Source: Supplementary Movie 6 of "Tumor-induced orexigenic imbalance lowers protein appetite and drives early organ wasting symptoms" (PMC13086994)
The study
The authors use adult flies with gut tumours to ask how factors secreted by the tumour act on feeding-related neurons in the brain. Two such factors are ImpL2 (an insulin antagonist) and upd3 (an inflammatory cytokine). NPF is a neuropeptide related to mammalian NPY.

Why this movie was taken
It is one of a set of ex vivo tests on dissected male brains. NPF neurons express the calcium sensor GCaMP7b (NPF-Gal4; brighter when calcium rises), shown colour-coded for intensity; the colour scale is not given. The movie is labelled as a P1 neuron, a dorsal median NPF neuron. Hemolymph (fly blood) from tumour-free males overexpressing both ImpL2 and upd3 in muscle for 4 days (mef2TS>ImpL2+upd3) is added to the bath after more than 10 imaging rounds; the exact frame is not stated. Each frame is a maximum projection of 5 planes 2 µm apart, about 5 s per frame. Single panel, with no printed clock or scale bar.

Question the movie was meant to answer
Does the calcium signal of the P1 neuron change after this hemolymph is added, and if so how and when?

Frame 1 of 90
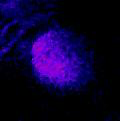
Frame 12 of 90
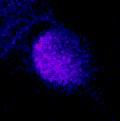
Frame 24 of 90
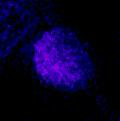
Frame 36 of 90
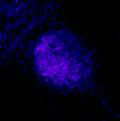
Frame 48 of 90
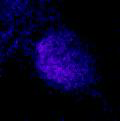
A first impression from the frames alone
Much of P1's calcium fall could be one slowing relaxation that began before the hemolymph was added. The soma was already about 11% down at frame 12 and ended about 42% down (values from the notes). A steady 1% loss per round would give about 59% below start by frame 90, so the cell fell less than its own baseline slope predicts. A rough single relaxation fixed on the first 12 frames with a 40-43% floor (my arithmetic; the floor was chosen near the observed end) gives about 20%, 30-31% and 37-39% below start at frames 24, 48 and 90, against about 23%, 34% and 42% observed. The part clearly tied to addition may therefore be only a few percent. Settling of tonic calcium after dissection, drift or fast early bleaching could carry much of the rest. This weakens the reading that ImpL2 plus upd3 causes the whole drop. The missing rebound, known from the sister recordings and not from this movie, remains the stronger argument.

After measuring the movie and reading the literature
P1 cell's dimming began before hemolymph, then stepped
This fly feeding-neuron was already dimming before blood was added, and its fall is probably not one smooth decay because it has a small extra drop (about 8 of 43 points) near the likely addition, but no recording without blood exists to say how much of the rest the blood caused.

The test that would settle this, P1 recorded for 90 rounds with no addition or buffer only, is not among the movies. What the hemolymph caused is therefore untested; what follows describes one cell against five others.

The first reader asked whether this neuron's fall might be one slowing decline that began before hemolymph. The early decline is real: 13% down by frame 12, 43% by the end. Sizes depend on an unknown grey offset, but the decline survives plausible offsets.

The claim that one relaxation explains nearly everything is less likely. The best single exponential misses an extra loss near frames 11-15. A step of 7-10 points improves the fit beyond all simulations of correlated noise, is located at frame 11 in a full scan, and survives dropping the frames around it. Evidence against me: extrapolating the first eight frames as a line misses by only z = -1.7 (ten frames, -2.8), and a partial upward step near frame 21 suggests some of the drop is transient. The same baseline predicts anything from 0.32 to 0.70 at frame 89, depending on the floor, so the reader's chosen floor did the work. Their 59% linear figure is too small: the measured line passes zero.

In the other movies the slope before addition is negative in five of five, beyond two standard errors in four. An extra early drop occurs in three of five, including both controls, but not with upd3 or ImpL2 hemolymph. So it does not look specific to ImpL2+upd3, yet a generic effect of adding fluid is unproven. Movies 4 and 5 decline before addition about as fast as Movie 6, yet recover: two of two steep-baseline cells show that slope alone does not fix the outcome.

Could it be optics? Neighbouring neuropil is flat in frames 1-8 and after 20, while the soma falls. This speaks against shared dimming, not against bleaching confined to GCaMP. The neuropil drop starts at frame 9, before the soma step, so a focus change could contribute; stable soma area and pattern argue against focus as main cause.

The paper partly shows this. Supplementary Fig. 3i plots a sloping baseline; in 3j two of three ImpL2+upd3 cells end near -0.3 and one near zero, and one of three controls also ends near zero. No drift correction is described in the passages read.

Verdict: an ordinary caution of a known kind. About a fifth of the fall sits near the likely addition; the rest cannot be assigned. The paper's claim of a missing rebound does not rest on the size of the fall.

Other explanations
(a) One relaxation only, as the first reader proposed. FOR: single-exponential residual is 1.7% rms; linear extrapolation from eight frames misses by only z = -1.7. AGAINST: structured residuals and a step beyond all simulations. Likelihood 0.15.

(b) Photobleaching or dimming shared by the field. FOR: all six cells slope down before addition. AGAINST: neuropil does not fall in frames 1-8 or 20-90 while the soma does; control M1 keeps rising to frame 90. Untested: what the neuropil signal consists of; if mostly autofluorescence, bleaching confined to GCaMP remains possible. Main cause 0.15; contributor 0.5.

(c) Focus or position shift. FOR: soma drifts about 5.5 px sideways and 2.5 px vertically; neuropil drops from frame 9, before the soma step; neuropil pattern correlation dips to about 0.7-0.8 at frames 9-14, partly because those blocks average fewer frames. AGAINST: soma half-maximum area stable, pattern correlation 0.97 or higher, neuropil correlation back at 0.96. Untested: single z planes and the mCherry channel are not in the movie. Source of the step 0.25; main cause of whole fall 0.1.

(d) The whole fall is inhibition by ImpL2+upd3. AGAINST: about 13 of 43 points are gone by frame 12. Likelihood 0.1.

(e) Addition already at frame 9. FOR: neuropil drop at frame 9. AGAINST: Methods say more than 10 rounds; slope over frames 1-8 is already -1.25 +/- 0.22 % of start per frame. Likelihood 0.2; the early decline stays either way, but the extrapolation test weakens to z = -1.7.

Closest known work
PMC7871415 (opened, passages) is the nearest opened paper outside the source: bleach correction including exponential fitting of a declining trace. Same kind of confound and model; differs in having no NPF neurons, hemolymph or stimulus.

PMC13086994 (source; opened in part): same recordings, plotted with a sloping baseline; does not separate the decline from the response.

PMC5369665 (opened by word search only, a check: no match for GCaMP, ex vivo, calcium or baseline): NPF neurons and feeding, context only.

PMC6271172 (not opened, a check listing): exponential bleaching of membrane probes.

Left as new: only the measured split in this one cell. Searches 22-25, 30, 31 listed no paper on baseline decline of NPF-P1 neurons in isolated brains.

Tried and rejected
Photobleaching shared by the whole field: disfavoured by flat neuropil before frame 9 and after frame 20. Decoding glitch or repeated frames: no duplicated frames, no outlying difference at frame 9. Saturation: maximum index 80 of 255 in M6; no near-zero soma pixels. Lateral drift as cause: fall persists after registration. Hidden grey offset: changes sizes (end -27% to -38% of F0), not the early decline. Baseline slope predicting outcome: fails in M4 and M5. My own first reading that the extra drop is a generic fluid response was narrowed: M4 and M5 lack it. A check failed on a library argument and was rerun as a check.

